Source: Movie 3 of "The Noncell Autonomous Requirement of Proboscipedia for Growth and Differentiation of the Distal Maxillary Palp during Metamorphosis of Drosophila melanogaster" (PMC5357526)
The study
The authors ask what the Hox protein Proboscipedia (PB) does in the development of the adult Drosophila mouthparts during metamorphosis, and how it relates to secreted signals such as Wingless (wg) and Hedgehog.

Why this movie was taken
A wild-type and a pb27/pb20 mutant animal were mounted side by side in halocarbon oil and imaged live, about every 2.5 min. Yellow is UAS-YFP driven by wg-GAL4, reporting the driver's activity; green is Ubi-GFP, intended to mark all cells. There are four panels: YFP in the two centre panels, GFP in the two outer ones. The left pair appears to be one animal and the right pair the other. Wild type is probably left and mutant right, but the printed wt/pb labels do not match this and the caption says left for both. Anterior is up. The clock shows h:min:s before (BHE) or after (AHE) head eversion, from 07:12:30 BHE to 18:47:30 AHE; the animals are synchronized to head eversion. No scale bar.

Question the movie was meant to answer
Where and when is the YFP reporter seen in each animal, and how do the two animals compare?

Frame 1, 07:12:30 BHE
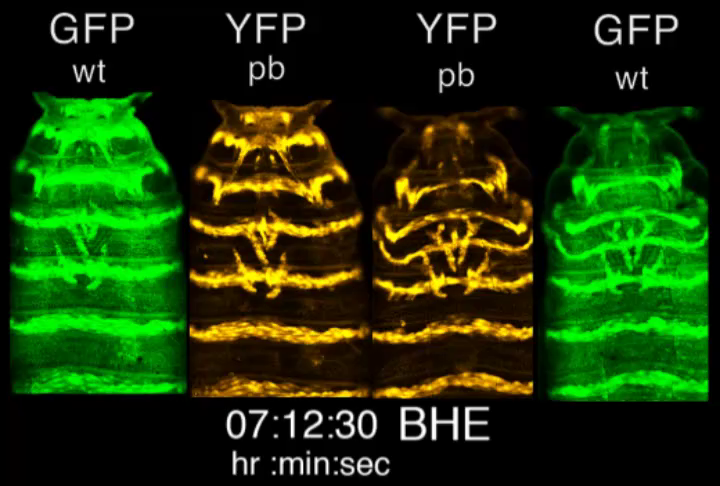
These are two prepupae, probably wild type in the left pair of panels and pb mutant in the right, still hours from head eversion. At this stage larval epidermis encloses the imaginal discs, the pouches of diploid cells that will build the adult body. At head eversion, muscle contraction and internal pressure normally push the head out of the thorax, and the paired labial discs go on to form the proboscis. PB gives those discs their mouthpart identity; without it, the adult labial palps develop as legs. Wingless is a secreted signal that helps pattern appendages, so the experiment asks whether losing PB changes where or when its driver is active in the developing mouthparts.

In both animals, wg-GAL4 is active in one transverse epidermal band per segment, the repeated segment-polarity pattern. Paired, branching YFP domains between the thoracic bands are probably ventral sectors of the leg discs. The anterior end is more strongly labelled in the left animal, while the right has fainter paired streaks and more bowed thoracic bands. Posture or staging could explain this, and no labial disc is yet identifiable. The GFP panels repeat the YFP bands, suggesting bleed-through, so they are weak as an independent all-cell reference.

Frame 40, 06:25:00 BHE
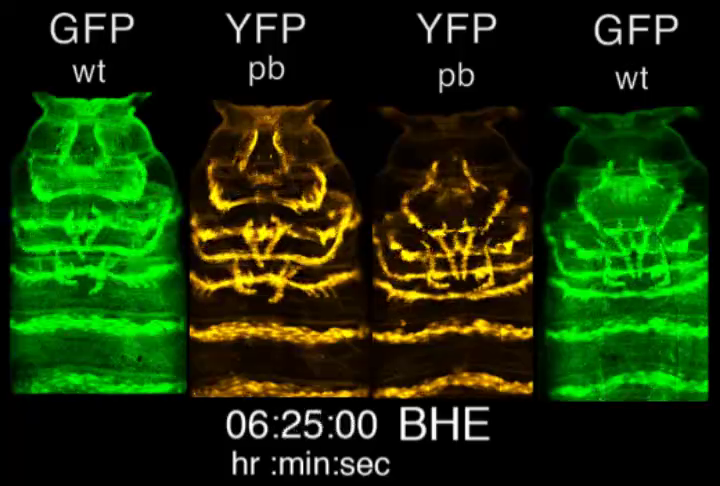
In both prepupae the epidermis of the head end and thorax is drawing back from the front of the puparium and compacting, while the abdominal bands stay put, so this is regional remodelling, not a whole-body shift. In the left animal the wg-GAL4-positive anterior epidermis retracts first, leaving the front nearly free of signal apart from paired curved streaks. The thoracic bands behind then bow and shift posteriorly. This probably reflects separation from the old cuticle (apolysis), with muscle contraction and fluid pressure pulling the sheet back.

The right animal started further along, with bunched bands and paired streaks already present. Its foremost band now narrows into a funnel and looks beaded, and the presumed leg-disc domains lengthen and spread, consistent with disc eversion. The left animal now resembles the right at the start, so staging explains much of the earlier anterior difference, and a pb effect is not yet needed. The streaks cannot yet be assigned to labial tissue.

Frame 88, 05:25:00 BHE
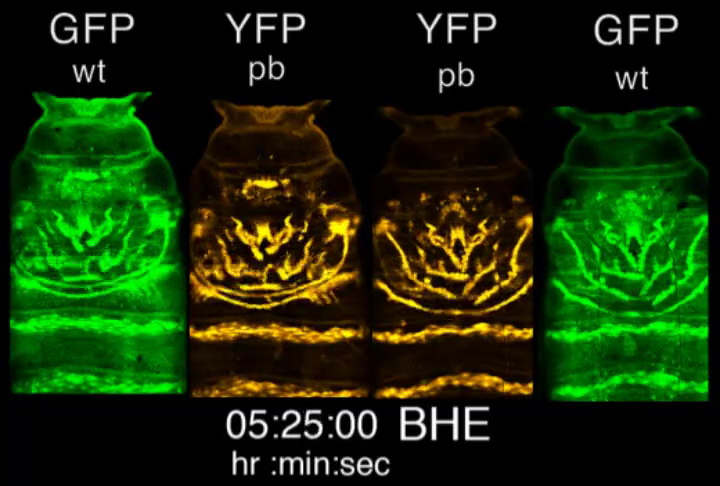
In both prepupae the thorax is changing over from larval to adult epidermis. In the left animal the beaded foremost wg-GAL4 band closes into a ring and breaks into dots that largely vanish, while the thoracic bands behind crowd into nested arcs and partly break up. The leg-disc domains meanwhile open into paired, V-shaped arrays across the ventral thorax. This fits disc epithelium everting, spreading and fusing over the thorax while larval cells contract and are displaced; cell death could contribute, but reporter loss alone cannot show it. The abdominal bands hold their place, as expected where larval epidermis is replaced later.

The right animal breaks up its ring roughly half an hour earlier, so it still leads in the same sequence despite synchronization to head eversion. In the left animal a faint midline patch lies between the anterior streaks from the start and brightens into a compact bar by about 05:50, while the streaks shorten down to its sides. The patch is therefore a separate tissue, now labelled more strongly or coming into focus, rather than collapsed larval streaks. The study's pb-GAL4 movies show paired pb-positive tissue in the same place, at the base of the mouth hooks, so it is a candidate for labial disc. The right animal has only a weaker, diffuse patch there, too ambiguous to call a pb effect.

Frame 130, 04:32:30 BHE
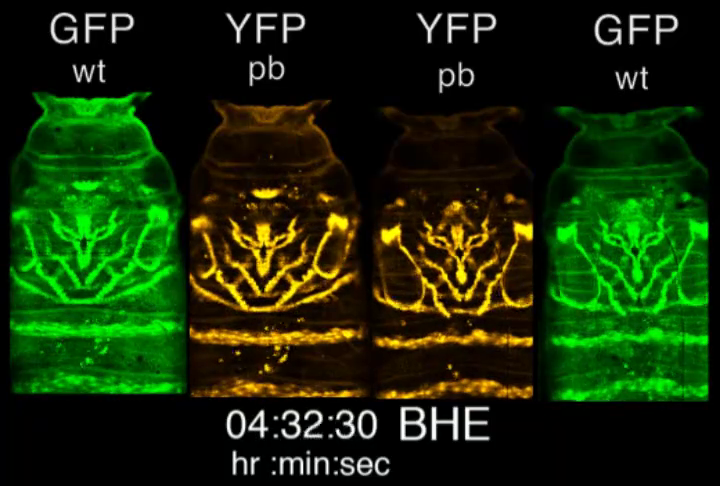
In both animals the everting thoracic discs now take on the shape of appendages. The wg-GAL4 lines sharpen into nested, posteriorly converging pairs, probably ventral stripes of the three leg pairs as they elongate and settle along the body. At each side, a line joined to a bright patch opens into a loop, most likely the wing margin, where Wingless is known to be expressed, as the blade flattens and expands. So the outermost lines I had grouped with the leg discs or larval bands probably belong partly to wing. The right animal's loops appear first and become larger, so it still leads.

In the left animal the remaining larval arcs thin and merge. From about 05:05, bright particles appear in its abdomen, shift posteriorly and then linger; the right gains only a few. They may be larval epidermal debris, free or engulfed by hemocytes, which would strengthen the case for cell death.

The left animal's oral patch compacts to a crescent, while the right's stays diffuse; labial identity and a pb effect remain unproven.

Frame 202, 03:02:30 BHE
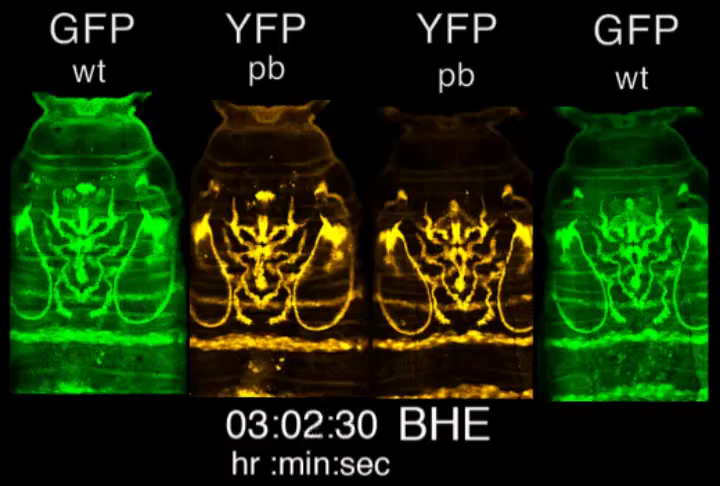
In both animals the wings and legs finish most of their early outgrowth and then nearly pause. The left animal does most of its growth before about 03:45: its presumed wing-margin loops widen and reach almost to the first visible abdominal band, while the hindmost leg stripes extend and turn outward at their tips. In other studies, such evagination depends on cell-shape change, rearrangement and matrix remodelling. The right animal rounds its loops sooner, but slowing lets the left catch up, again pointing to staging rather than pb.

In each animal the larval arc at the hind-leg tips straightens into a band and its middle slips forward as the legs and wings extend past it, in the right animal at about 04:25 to 04:15 and in the left at about 04:05 to 03:50. The change is continuous, so this is probably one strip of larval epidermis, first bowed back by the growing appendages and then relaxing beneath them. It was not simply thinning and merging. The left animal's abdominal particles become fewer, perhaps cleared or moved out of focus, while a diffuse patch begins to appear nearby.

The left oral patch stays compact and bright, while the right's narrows to a small, dimmer midline peak next to the leg stripes. This persistent difference lies where labial tissue is expected, but neither patch can be firmly identified.

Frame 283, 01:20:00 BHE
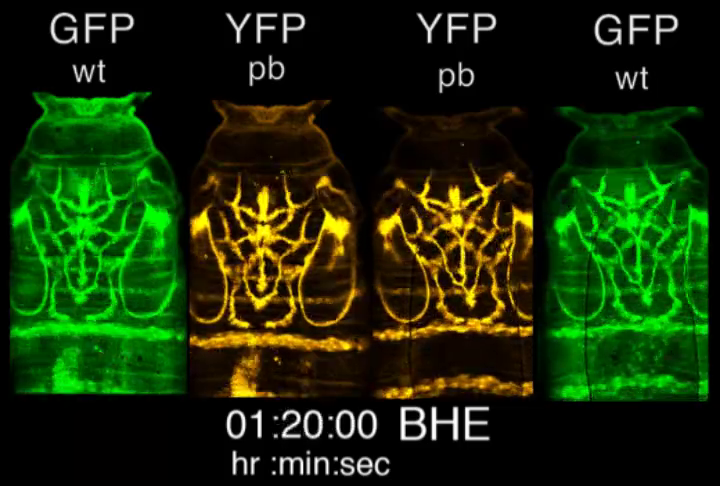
Both animals spend most of this interval in the near-pause, with only slow hind-leg lengthening bringing the wg-GAL4 stripes at the tips closer to the abdominal band. The right animal breaks the pause abruptly: between 01:32:30 and 01:27:30 its thorax begins to lengthen and its front advances, and by 01:20 its foremost leg stripes have moved forward about two and a half times as far as its abdominal band. Their side branches spread toward the shoulder patches. The left animal starts the same advance only after about 01:27 and has gone less far, so the right still leads. The smaller shift of the abdomen is whole-body movement, and the rest is stretching of the thorax. Muscle contraction driving hemolymph forward is a likely cause; in other work, irregular muscle twitching begins about three hours before the ecdysis movements (PMC8331185). The front of the puparium is still empty, so the head has not everted.

As the leg stripes advance, they close up on the left animal's oral patch and the right's midline peak, leaving a similar midline bar in each. The earlier difference is therefore hidden and cannot be followed further here.

A diffuse column grows in the left animal's abdomen in both channels. Gut, fat body or a larval salivary gland are possible; in the study's other movies, bright salivary glands extend through this region.

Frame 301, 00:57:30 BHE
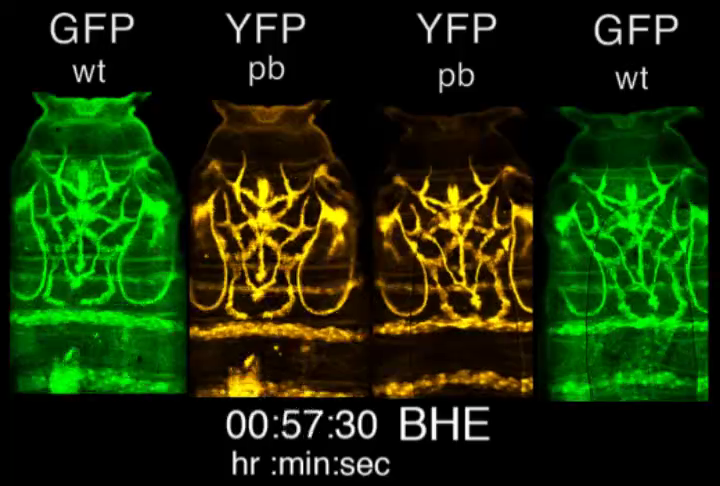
Both animals continue the slow forward shift that began before 01:20, with no sign yet of head eversion: the front of the puparium is still empty of wg-GAL4-positive tissue. In the left animal the foremost leg stripes creep toward the head end, and the wing tips and abdominal band follow, with a more posterior band starting to enter view. The right animal's bands and wing tips also move forward, but its foremost stripes barely do. Most of this is therefore transport of the whole body inside the case, probably by muscle contraction and hemolymph pressure, rather than new appendage growth. The wg-GAL4 pattern itself is unchanged, so these cells are being moved, not switching the driver on or off.

The left animal's diffuse abdominal patch withdraws posteriorly and a compact bright body appears at its front. Soft internal material being displaced would fit, but its identity is still uncertain. Neither labial tissue nor a pb-dependent difference can be identified.

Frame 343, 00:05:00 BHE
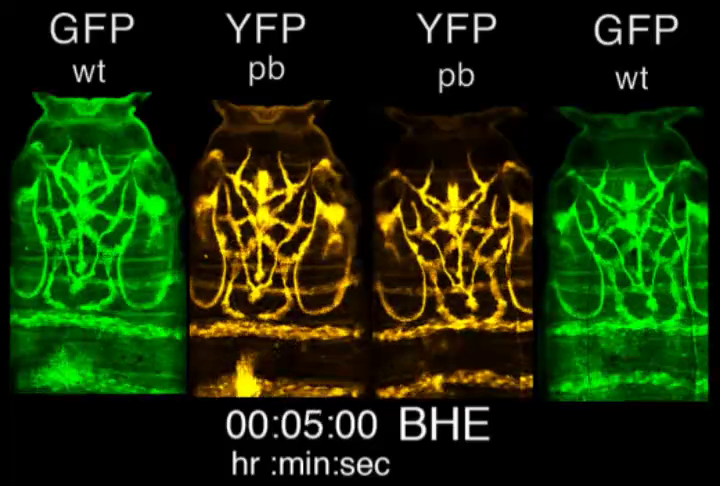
Five minutes before head eversion, both animals still have their heads inside the thorax. The wg-GAL4 pattern in legs and wings holds its layout, with only a slight further forward creep of the foremost stripes, which ends by about 00:40. In the last quarter hour the abdominal band and wing tips of both animals slip back and partly return, while the leg stripes stay nearly still. The body wall is therefore already being pulled between abdomen and thorax, probably by muscle contraction. In other studies head eversion is abrupt, with movements that sweep forward and push hemolymph into the front of the body (PMC8331185).

The other main activity is inside the abdomen. In the left animal the diffuse column, still with the compact body at its front until about 00:42:30, stretches forward nearly to the first abdominal band by 00:40, is short again by 00:27:30, and extends and withdraws repeatedly afterwards. This back-and-forth favours soft viscera pushed by body-wall contractions or moving by peristalsis over settled debris; gut or salivary gland would fit. Visible gut movement is a known sign that pupal ecdysis is near (PMC8331185). The right animal shows fainter, shifting granular signal, mostly in GFP. Because the left column appears in both channels, it may not report wg-GAL4 activity. No labial domain or pb difference is identifiable yet.

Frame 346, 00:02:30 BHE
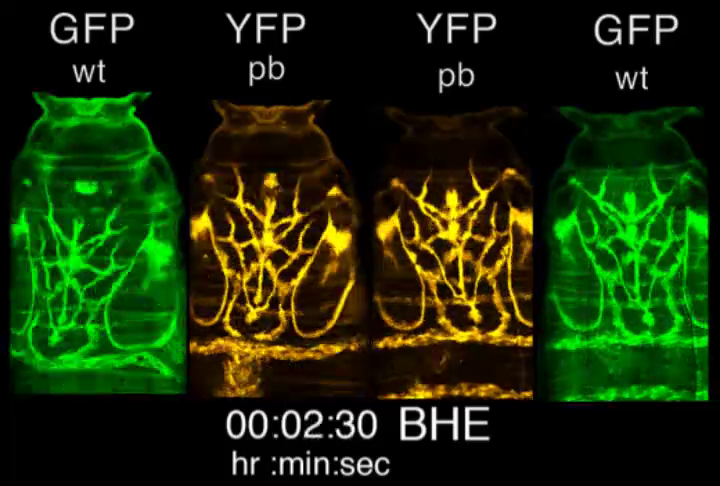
The left animal begins the rapid body movement that leads into head eversion: its thorax is drawn backward and the tissue along its ventral midline pulls apart. The front of the midline bar separates as a compact patch, while the leg stripes tilt and stretch, the wing loops lengthen, and the abdominal band moves back and buckles. GFP shows a more advanced state than YFP, so the channels were probably captured moments apart, with the body moving fast between scans. The abdominal material now reaches the band, consistent with viscera and fluid being driven forward. In other studies, muscle contractions pull the prepupa back from the puparium's front before hemolymph pressure everts the head.

The right animal makes only a small backward shift with its pattern intact, a lag of minutes that cannot be assigned to pb. The left patch may be the oral tissue that seemed to merge with the bar, making it a candidate for mouthparts, but its labial identity is unproven. Neither head has everted.

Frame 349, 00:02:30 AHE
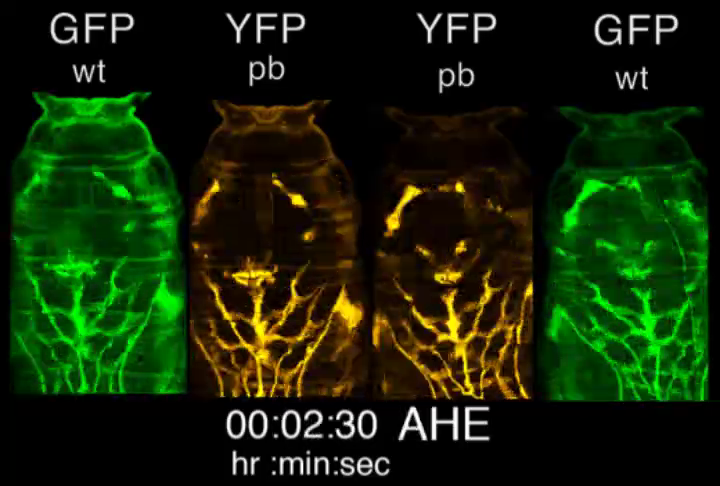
Both animals have now everted their heads, within five minutes, exposing head tissue that had been tucked inside the thorax. The thorax is carried backward, so wing tips and abdominal bands leave the view, while the leg stripes keep their layout and head domains appear ahead of them. Such speed requires mechanical unfolding, probably by muscle contraction and hemolymph pressure; these wg-GAL4 cells must already have been labelled, merely hidden or folded. The right animal's lag has vanished, so it was only timing.

The foremost curved streaks are probably antennal or eye-margin tissue. The midline domain just ahead of the legs is the best candidate yet for labial tissue: broad, transverse and fringed in the left animal, compact in the right, with two oblique patches in front that could be maxillary or other mouthpart tissue. This could be the first pb-related difference, but incomplete unfolding or tilt could also cause it; the right animal's streaks are lopsided. The left animal's separated patch plausibly became this domain, but the jump is too large to trace.

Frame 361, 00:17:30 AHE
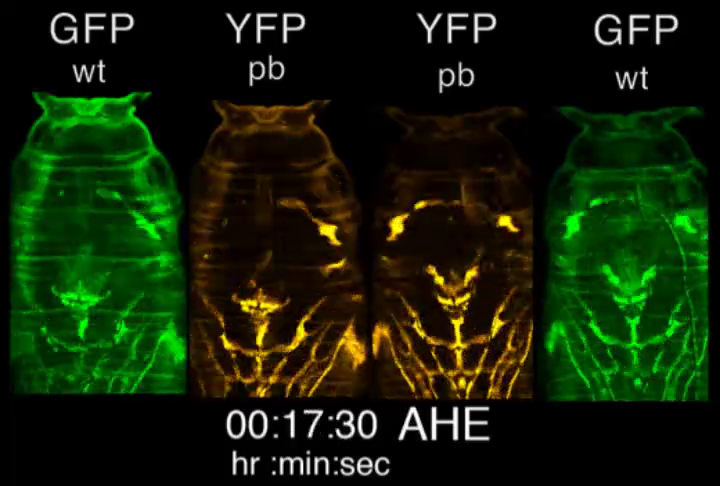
Both animals are still enlarging their newly everted heads, and the mouthpart region and thorax slide steadily backward while the foremost domains move much less. The first-leg stripes shift back with them as the anterior leg branches open into a broad U, with more posterior branches leaving view. This slower phase after the eversion jump fits hemolymph inflating the head and unfolding tissue, rather than new wg-GAL4 activation.

In the right animal, the missing antennal or eye-margin patch comes into view, making that pair more symmetrical. Its oblique patches meanwhile swing inward and join the transverse midline domain in a V. The left animal keeps a broad, fringed bar without such a V, so tilt now explains the mouthpart difference less well, though unequal unfolding still could. If this is labial tissue, its wg-GAL4 domain may be differently shaped without PB, but neither tissue identity nor genotype is secure. The left animal's lost lateral streak is probably a focus effect, since such patches flicker.

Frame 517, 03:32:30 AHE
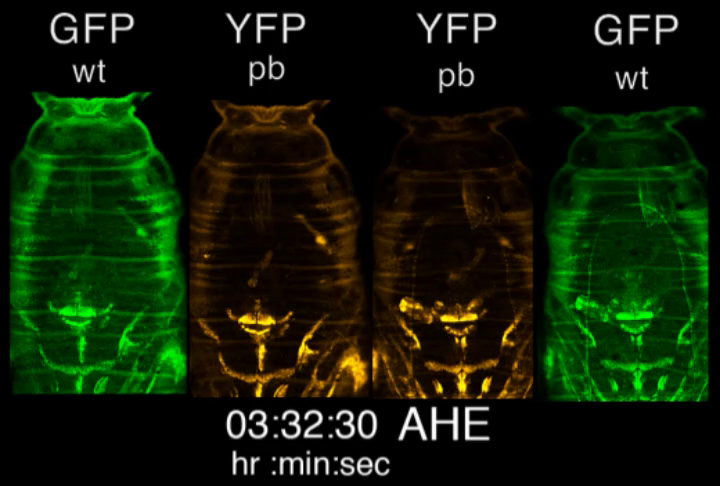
Both animals finish the fast unfolding after head eversion by about 00:50, then become nearly still. The right animal makes the last abrupt move: between 00:42:30 and 00:47:30, as one arm of its V shortens, a long wg-GAL4-positive process with a knobbed tip springs out sideways from that side of the mouthparts. Such speed means already labelled tissue swung out or everted, probably under hemolymph pressure. The other arm remains a short oblique process. The left animal has only two small, symmetrical side arms.

The process is a strong candidate for palp tissue altered by loss of PB. In the study's hh-GAL4 movie, the animal labelled pb also gains lateral processes beside the mouthparts within 45 minutes of eversion, one of them just as abruptly, and its wild type has none. Null pb mutants are known to form legs in place of labial palps (PMC8580299). Uneven unfolding could still explain why only one side is long here.

The antennal or eye-margin patches fade from both channels within about half an hour, leaving faint spots. That is too quick for simple YFP decay after driver shutoff, so the tissue probably moved out of focus as the head filled. The central mouthpart domain settles back against the legs and keeps strong reporter signal. In the left animal it resolves into a transverse bar over a crescent, with a midline stripe behind; the right animal's posterior funnel slowly shortens into a similar bar and crescent. The fixed faint rods near the midline may be shed larval mouth hooks or cuticle.

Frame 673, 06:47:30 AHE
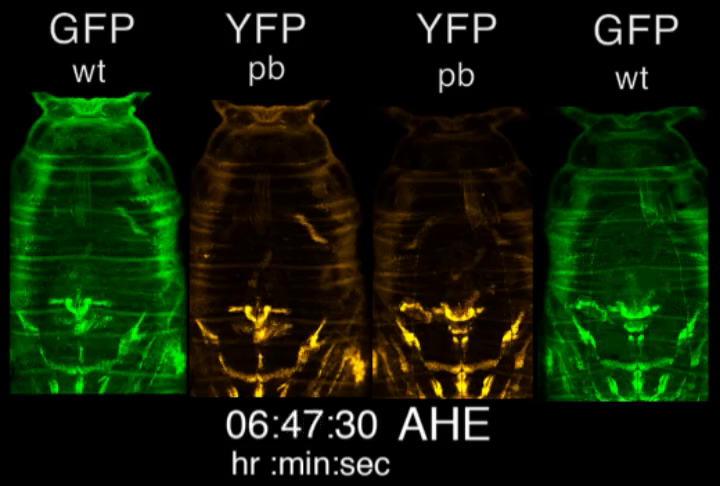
Both animals have moved from rapid unfolding to slow local remodelling, reshaping the mouthpart epithelium over hours while the surrounding body barely moves. In the left animal, the bar and crescent contract into a T-shaped domain with a cup-like centre, and the midline stripe behind it thins. From about 05:10 a diffuse, speckled wg-GAL4 reporter patch grows beside it, mainly on one side; this could be epithelium turning into view or cells being shed. The right animal also forms a cup, with small paired spots behind, but no comparable patch.

The right animal's lateral process persists but loses about a third of its signal and thins into an outlined loop, while the cup beside it keeps its brightness. The loss is therefore local, from a weaker driver, a thinning epithelium or a turn out of focus, not general fading. Lasting this long, the process is not briefly delayed unfolding. With similar processes in the pb animal of the hh-GAL4 movie, altered palp tissue is the best reading, although it is long on one side only.

The anterior streaks lengthen gradually, strongly in the left animal and faintly in the right, supporting their earlier loss as partly focus-related. The compaction of the first-leg branches probably reflects epithelium pulling away from pupal cuticle.

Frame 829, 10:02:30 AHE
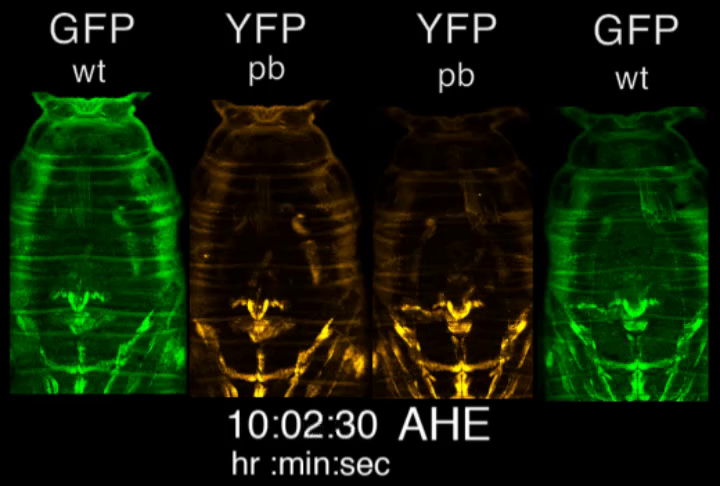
Both animals continue slow remodelling of the head and mouthparts. In each, the anterior streak shortens and turns into a compact, hook- or club-like domain, and behind it an elongated domain gradually appears from about 07:30, stronger in the left animal. The first is probably antenna folding, and the second may be eye margin, where Wingless is known to be expressed. New driver activity or tissue moving into focus could each explain it.

In the left mouthparts, the lateral arms become scalloped and the speckled patch behind the cup spreads more evenly across the midline, favouring a sheet of epithelium over shed cells. In the study's pb-GAL4 movie the maxillary palps come to lie in front of the larger, pb-positive labial lobes. By position, the arms could thus be maxillary and the sheet behind them labial. In the right animal, the cup deepens and the small spots behind it join into a compact plate, a possible counterpart about half as wide.

The right animal's lateral loop flattens into a thin, dimmer line but stays attached. Because its cup bears short side arms as well, the process is an addition to them, which fits displaced or transformed labial tissue better than a maxillary palp. Leg stripes straighten and narrow, consistent with continued epithelial retraction from pupal cuticle.

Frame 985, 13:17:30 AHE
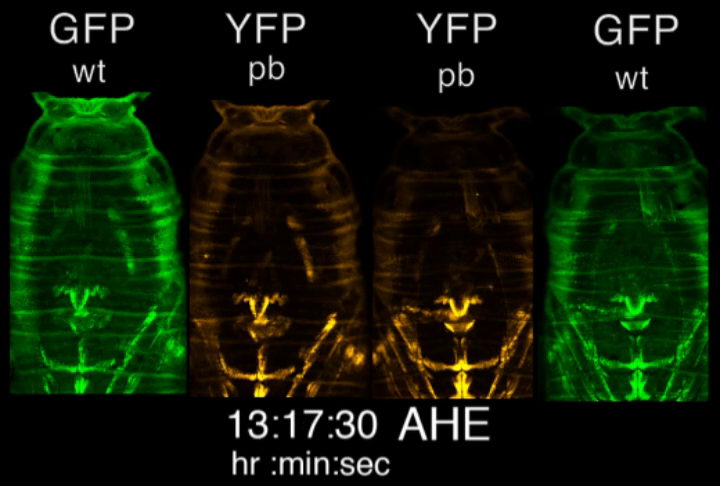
Both animals keep refining head and mouthpart epithelium slowly, with no abrupt movement. In the left animal the mouthpart cup narrows from a U to a V and shifts slightly forward, while its scalloped arms become more fringed. The patch behind it dims and rounds up, consistent with epithelium folding or contracting toward the midline. The right animal's cup also edges forward and gains short, scalloped arms, while the plate behind separates into a smooth crescent. The cup and arms therefore become more alike, weakening them as evidence for a pb effect, but the presumed labial tissue behind stays narrower in the right animal.

The right animal's lateral process dims and becomes beaded but persists, with no equivalent on the left. Leg-like palp tissue remains possible, although no joints are visible; local reporter decline or epithelial thinning could explain the beading.

In the left animal the antennal hook straightens and the presumed eye-margin domain slims and moves forward, probably through continued head shaping. The first-leg stripe narrows and breaks from the transverse bar, fitting further retraction from pupal cuticle or patchy driver loss.

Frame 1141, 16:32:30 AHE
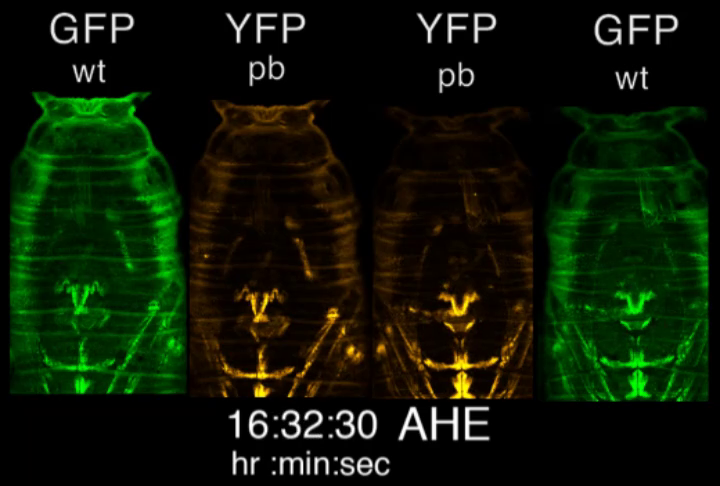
Both animals continue slow epithelial shaping with no large body movement, and most wg-GAL4 domains become thinner and more sharply outlined. In the left animal, the scalloped mouthpart arms curl backward into small hooks and the central V separates into finer lines, while the patch behind gains a bright rim on one side. This probably reflects folding and contraction of the mouthpart epithelium. In the right animal, the cup's arms also become hooked, and the crescent opens into a shallow, triangular outline, so the central mouthparts still follow similar courses.

The right animal's lateral process breaks into faint beads, losing more than half of its remaining signal, mostly after about 14:20. Nearby lateral leg stripes dim and narrow too, while the cup and the transverse leg bar keep their brightness. Bleaching or a general loss of driver activity is therefore unlikely; local driver decline, epithelial thinning or movement out of focus can each explain it. Fading of the reporter says little about what the tissue is, so the process remains the clearest difference and a candidate for leg-like palp.

The left first-leg stripe develops short crossbars near its forward bend, possibly folds at a forming joint. The presumed eye-margin domain narrows, while strong midline leg signal persists.

